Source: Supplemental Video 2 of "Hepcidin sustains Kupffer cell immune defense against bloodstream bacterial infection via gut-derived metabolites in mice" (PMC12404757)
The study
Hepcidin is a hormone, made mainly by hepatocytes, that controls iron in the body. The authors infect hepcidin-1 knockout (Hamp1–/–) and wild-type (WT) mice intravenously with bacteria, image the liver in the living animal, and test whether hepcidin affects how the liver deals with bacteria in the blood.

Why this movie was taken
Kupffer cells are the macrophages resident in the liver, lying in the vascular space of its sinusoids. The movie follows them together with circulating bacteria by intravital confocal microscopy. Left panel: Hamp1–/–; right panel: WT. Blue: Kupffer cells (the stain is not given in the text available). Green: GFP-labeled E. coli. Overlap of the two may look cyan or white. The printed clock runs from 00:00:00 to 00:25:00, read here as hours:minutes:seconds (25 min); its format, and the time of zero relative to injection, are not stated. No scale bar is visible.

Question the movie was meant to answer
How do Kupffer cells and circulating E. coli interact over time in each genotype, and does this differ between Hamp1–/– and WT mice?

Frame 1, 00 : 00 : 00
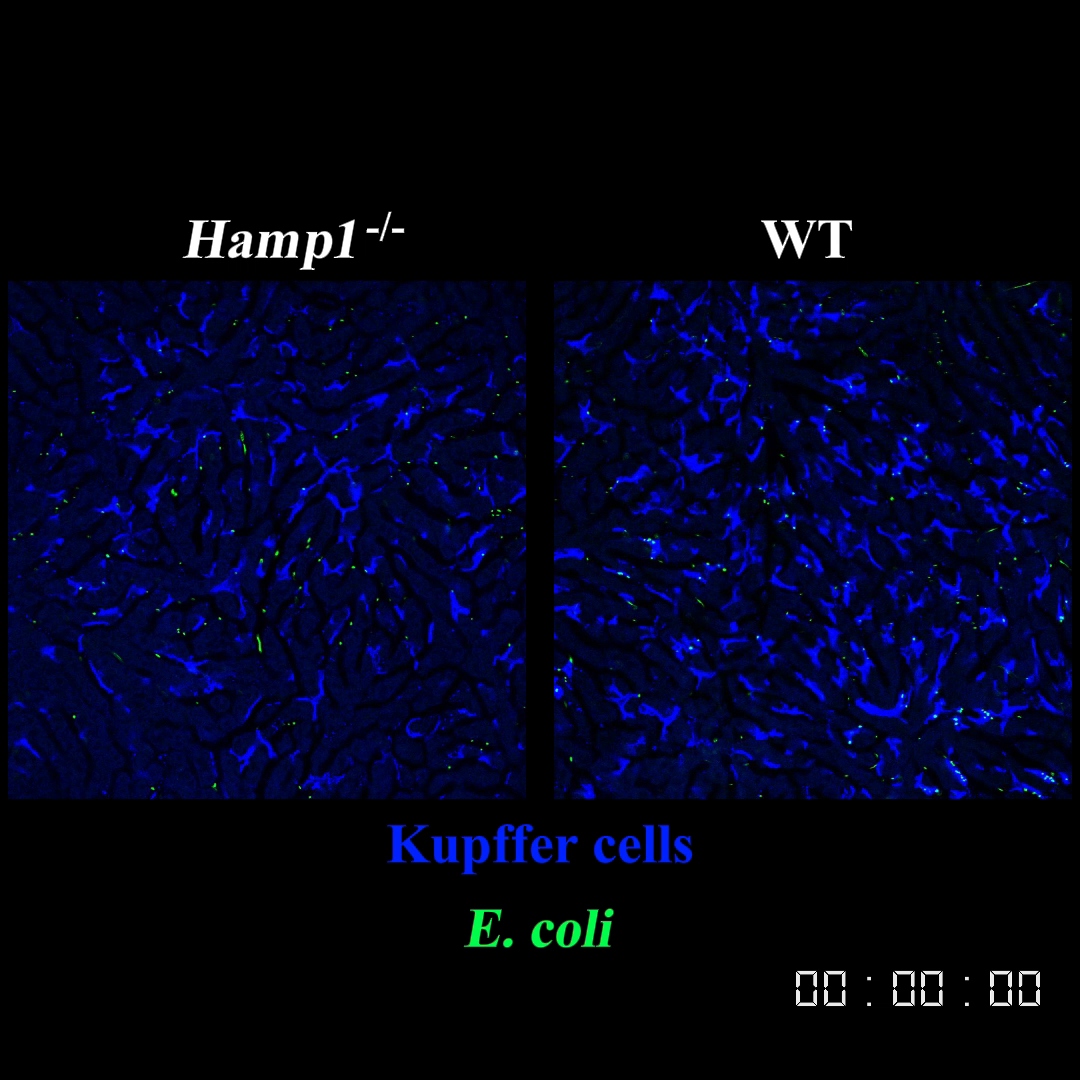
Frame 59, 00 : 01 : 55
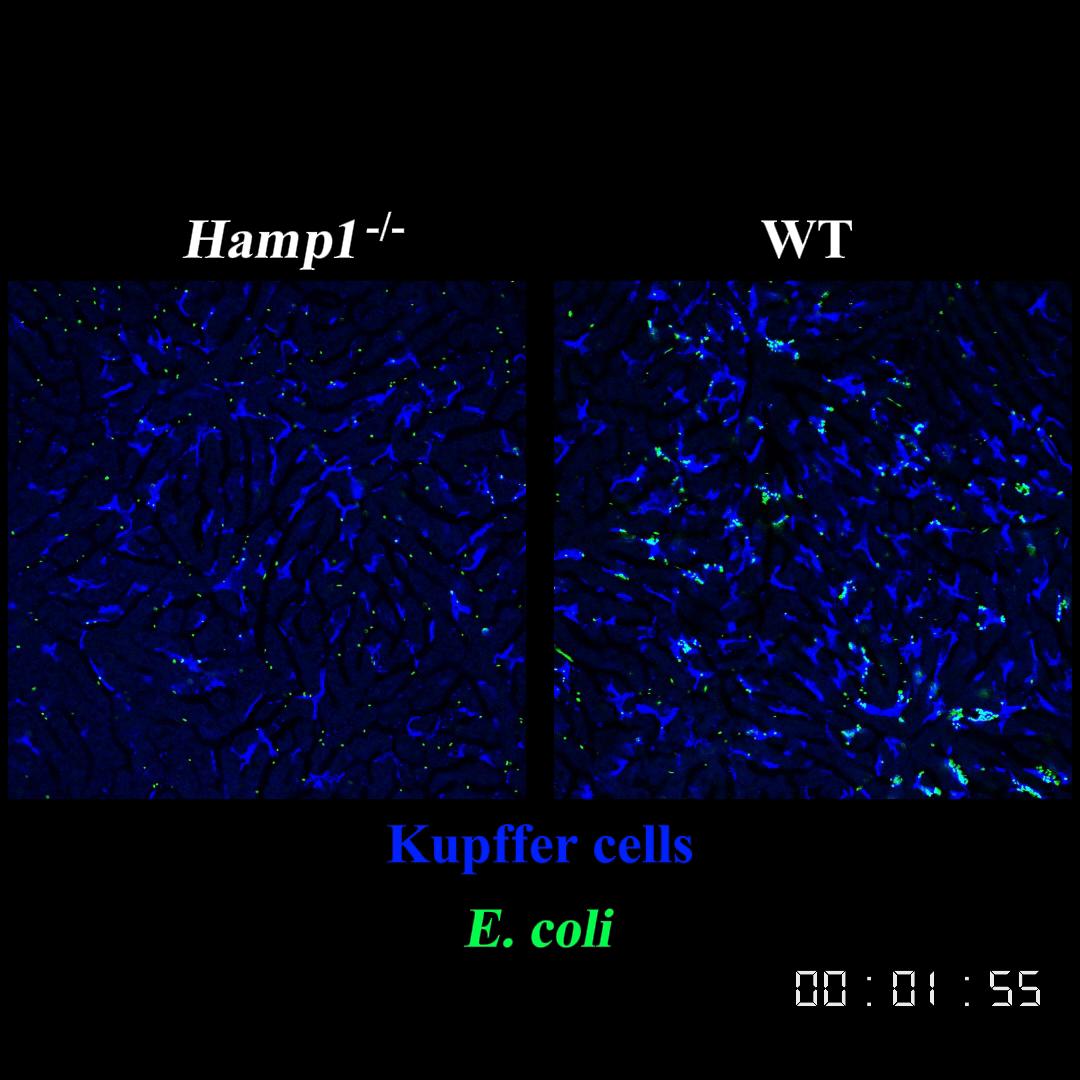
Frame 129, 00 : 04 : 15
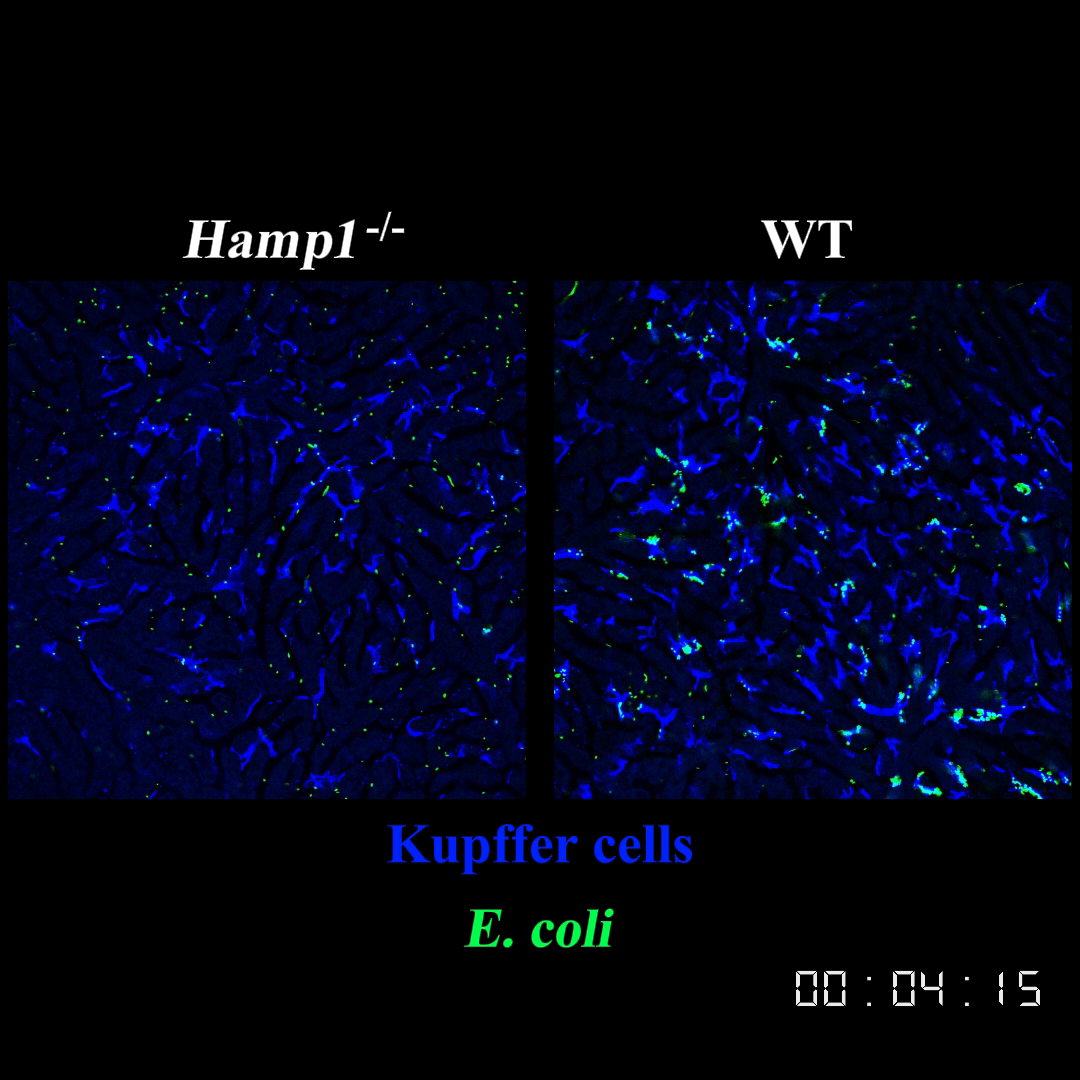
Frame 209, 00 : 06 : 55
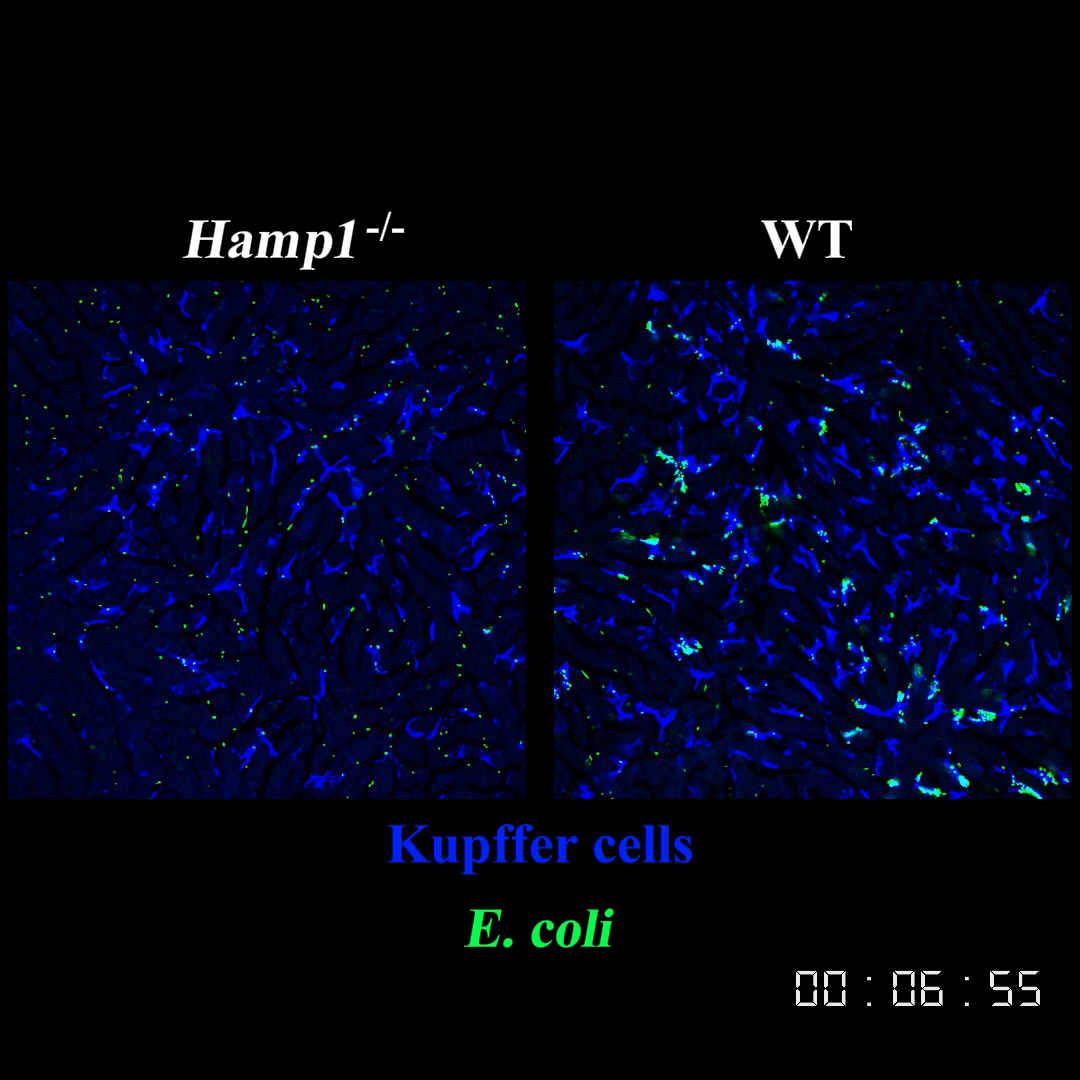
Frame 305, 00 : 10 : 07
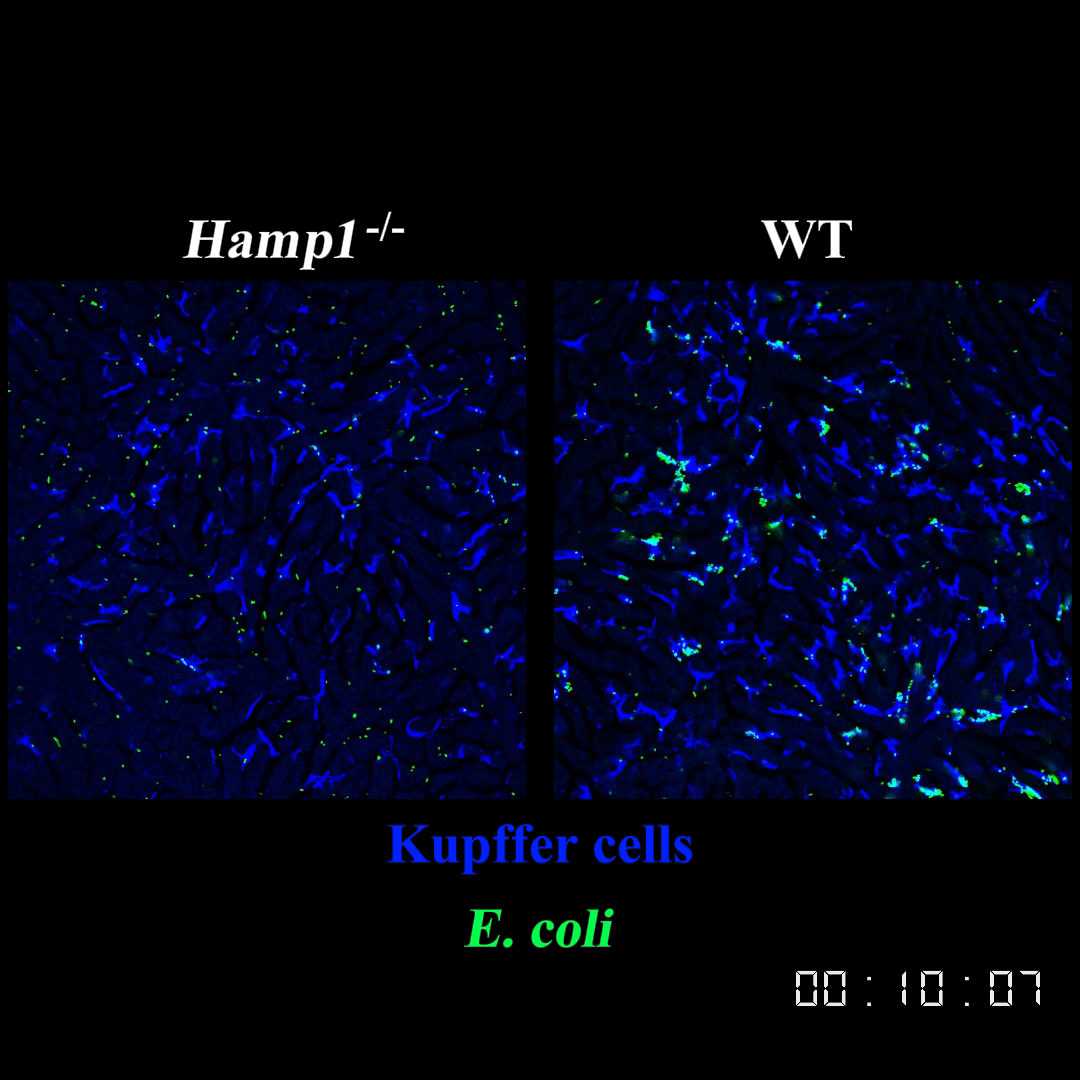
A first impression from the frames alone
Capture seems to seed further capture: bacteria add next to bacteria already held, forming a string beyond the visible macrophage stain. Frames: separate spots near this cell at frames 22-43 become a beaded string by frames 108-172 and a dense branched deposit by frames 193-305, while similar Kupffer cells nearby stay nearly empty. Part of the string initially lies off visible stain. Established: complement and scavenger receptors on Kupffer cells arrest bacteria. Inference: the first catch may make the next easier, through local complement deposition, receptor clustering, agglutination or a net-like or platelet-coated surface. A thin unstained process in a well-supplied sinusoid is the plain alternative.

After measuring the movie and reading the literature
Bacteria pile up along a pre-existing macrophage arm
In one wild-type mouse liver, E. coli from the blood collect over about 12 minutes along a thin, branched macrophage arm that was already stained before it was loaded; the movie does not show that bacteria already held help to catch more, and cannot fully rule it out.

Kupffer cells reach into liver sinusoids and catch bacteria from flowing blood. The first reader saw a string of E. coli grow near one wild-type Kupffer cell, partly off the stain, and proposed that caught bacteria make the next catch easier. The movie cannot test mechanism: it has no depth, flow, complement or platelet label, and my arrival counts leave out bacteria landing in direct contact with held ones.

The growth is real, for one string. Spots become a beaded line and then a dense branched deposit. Held area rises from 26 px at 1.1 min to 334 at 12.2 min, then stops. It is the largest of 15 sizeable deposits, while 58% of 175 stained objects still hold nothing at 16 min.

The "beyond the stain" part mostly fails. A thin forked process lies under the string before loading. Of the first held pixels 94% are on stain at the lower threshold and 73% at the stricter one, where 96% are within 2 px. By 9-11 min these within-2-px values are 93% and 79%. One gap of about 4 px is unstained in this plane.

Ordinary filling fits best, but not cleanly. Loading begins as five separate patches. Gain over the 15 deposits falls from 719 px (0-2 min) to 467 (2-6) and 192 (6-10); 2 of 15 gained more in 6-10 than 2-6 min. Against this, the string's share rises from 3.5% to 14.9%, its gain rebounds between 4 and 8 min, and its filled ends extend inward. It was also chosen because it grew most.

Timing was tested directly. Neighbouring spots arrive closer in time than chance over the whole period (26.8 vs 37.5 frames, none of 500 permutations as low), with no excess at 30-60 px. The excess is strongest in the first 2.2 min, with many same-frame pairs and registration flips; that motion causes it is inference. After 2.3 min it is not significant (p 0.09), although simulated 20% chain growth is detected in 40 of 40 runs. Cells loaded early gain more at first (rho 0.31) but not later (-0.05). Weak pair clustering also appears in one of four other panels.

A dense deposit on stained cells recurs in one of four other movies. The source's Figure 2A shows loaded and empty cells side by side, and its text proposes cell surface area as a factor. Seeding is not supported, though a weak or contact-only effect remains possible.

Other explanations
1. Seeding by held bacteria (the reader's idea): about 12%. For: over the whole period neighbours within 10 px arrive closer in time than permuted times (26.8 vs 37.5 real frames, 0 of 500 permutations as low; n=234 arrivals), with no excess at 30-60 px. The "next to an earlier arrival" fraction is below its null at 10 and 15 px (0.329 vs 0.351; 0.440 vs 0.474), the direction simulated chain growth gives. After 2.2 min short-interval pairs are still slightly high (within 15 px and 7 frames, 13 vs about 8). In S7 WT-to-Hamp1-/- such pairs are 8 vs 4.1, p 0.04 at 10 px, p 0.06 and 0.12 at 6 and 15 px, and early load predicts early gain (rho 0.55, 0.49 after area). Late gain is highest in the 10-30 px class in S7 WT-to-WT (9.1 px, 7 cells) and S6 WT-control (10.2 px, 8 cells). Against: same-frame pairs are overrepresented (10 vs 2.8) and the excess is strongest in the first 2.2 min, when registration flips; that motion causes it is inferred, not shown. After 2.3 min the gap test is not significant (p 0.09 and 0.12; n=131), while simulated 20% chain growth is detected in 40 of 40 runs. Late load-gain rho is -0.05 here and 0.07, 0.03, -0.52 and 0.00 in the other four panels. Linear reinforcement per cell cannot be told from fixed inequality by order.
2. Platelets, nets or agglutination: about 4%. Untested; a late overhang of a few px leaves room for stacking.
3. Movement of held bacteria or process retraction: contributes, since the string shifts and condenses; cannot alone explain green rising from 8,154 to 83,359 units (0.5-12 min).
4. Blooming: small; 2-11 saturated px, but blur widens clumps.
5. Bacterial growth: unlikely in 12 min (established doubling near 20 min).

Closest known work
Nearest opened: PMC12404757 (source; passages and Figures 2 and 4): same experiment, loaded and empty cells visible, surface area proposed as a factor. Left over: the time course of one string and the timing tests, which establish no new mechanism.
PMC13722319 (review, opened passages): Kupffer cells capture under sinusoidal flow by complement, scavenger and Fc receptors; platelets can accumulate with Kupffer cells at sites of infection. No seeding of capture by held bacteria in the passages read.
PMC6783440 (opened passages): intravital capture of yeast by Kupffer cells through C3 and CRIg; no string growth found in the passages read.
PMC4972575 (Wong 2013, platelet nucleation with bacteria on Kupffer cells) and PMC8691525 (Gola 2021, immune zonation): tried, not in the open collection; known here by title only.
PMC9525399 (abstract only): moving Kupffer cell protrusions.

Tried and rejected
1. "Next to an earlier arrival" fraction: set aside as a weak test, because simulated chain growth moves it only slightly and downward; note that the observed main-movie values at 10 and 15 px are also low. Replaced by the time-gap test, whose positive control works.
2. Short-interval pair excess: present in the main movie, strongest early; weak in one S7 panel, not significant in the other three. Not accepted as seeding, not fully explained.
3. First overlap of string with stain (37-41% at Otsu) was affected by misregistration and late thick clumps; repeated with local registration, where late Otsu overlap is still 38-40% but most pixels are within 2 px.
4. Per-cell masks split the string's process into small objects (51 and 34 px), so per-cell gains there are approximate.

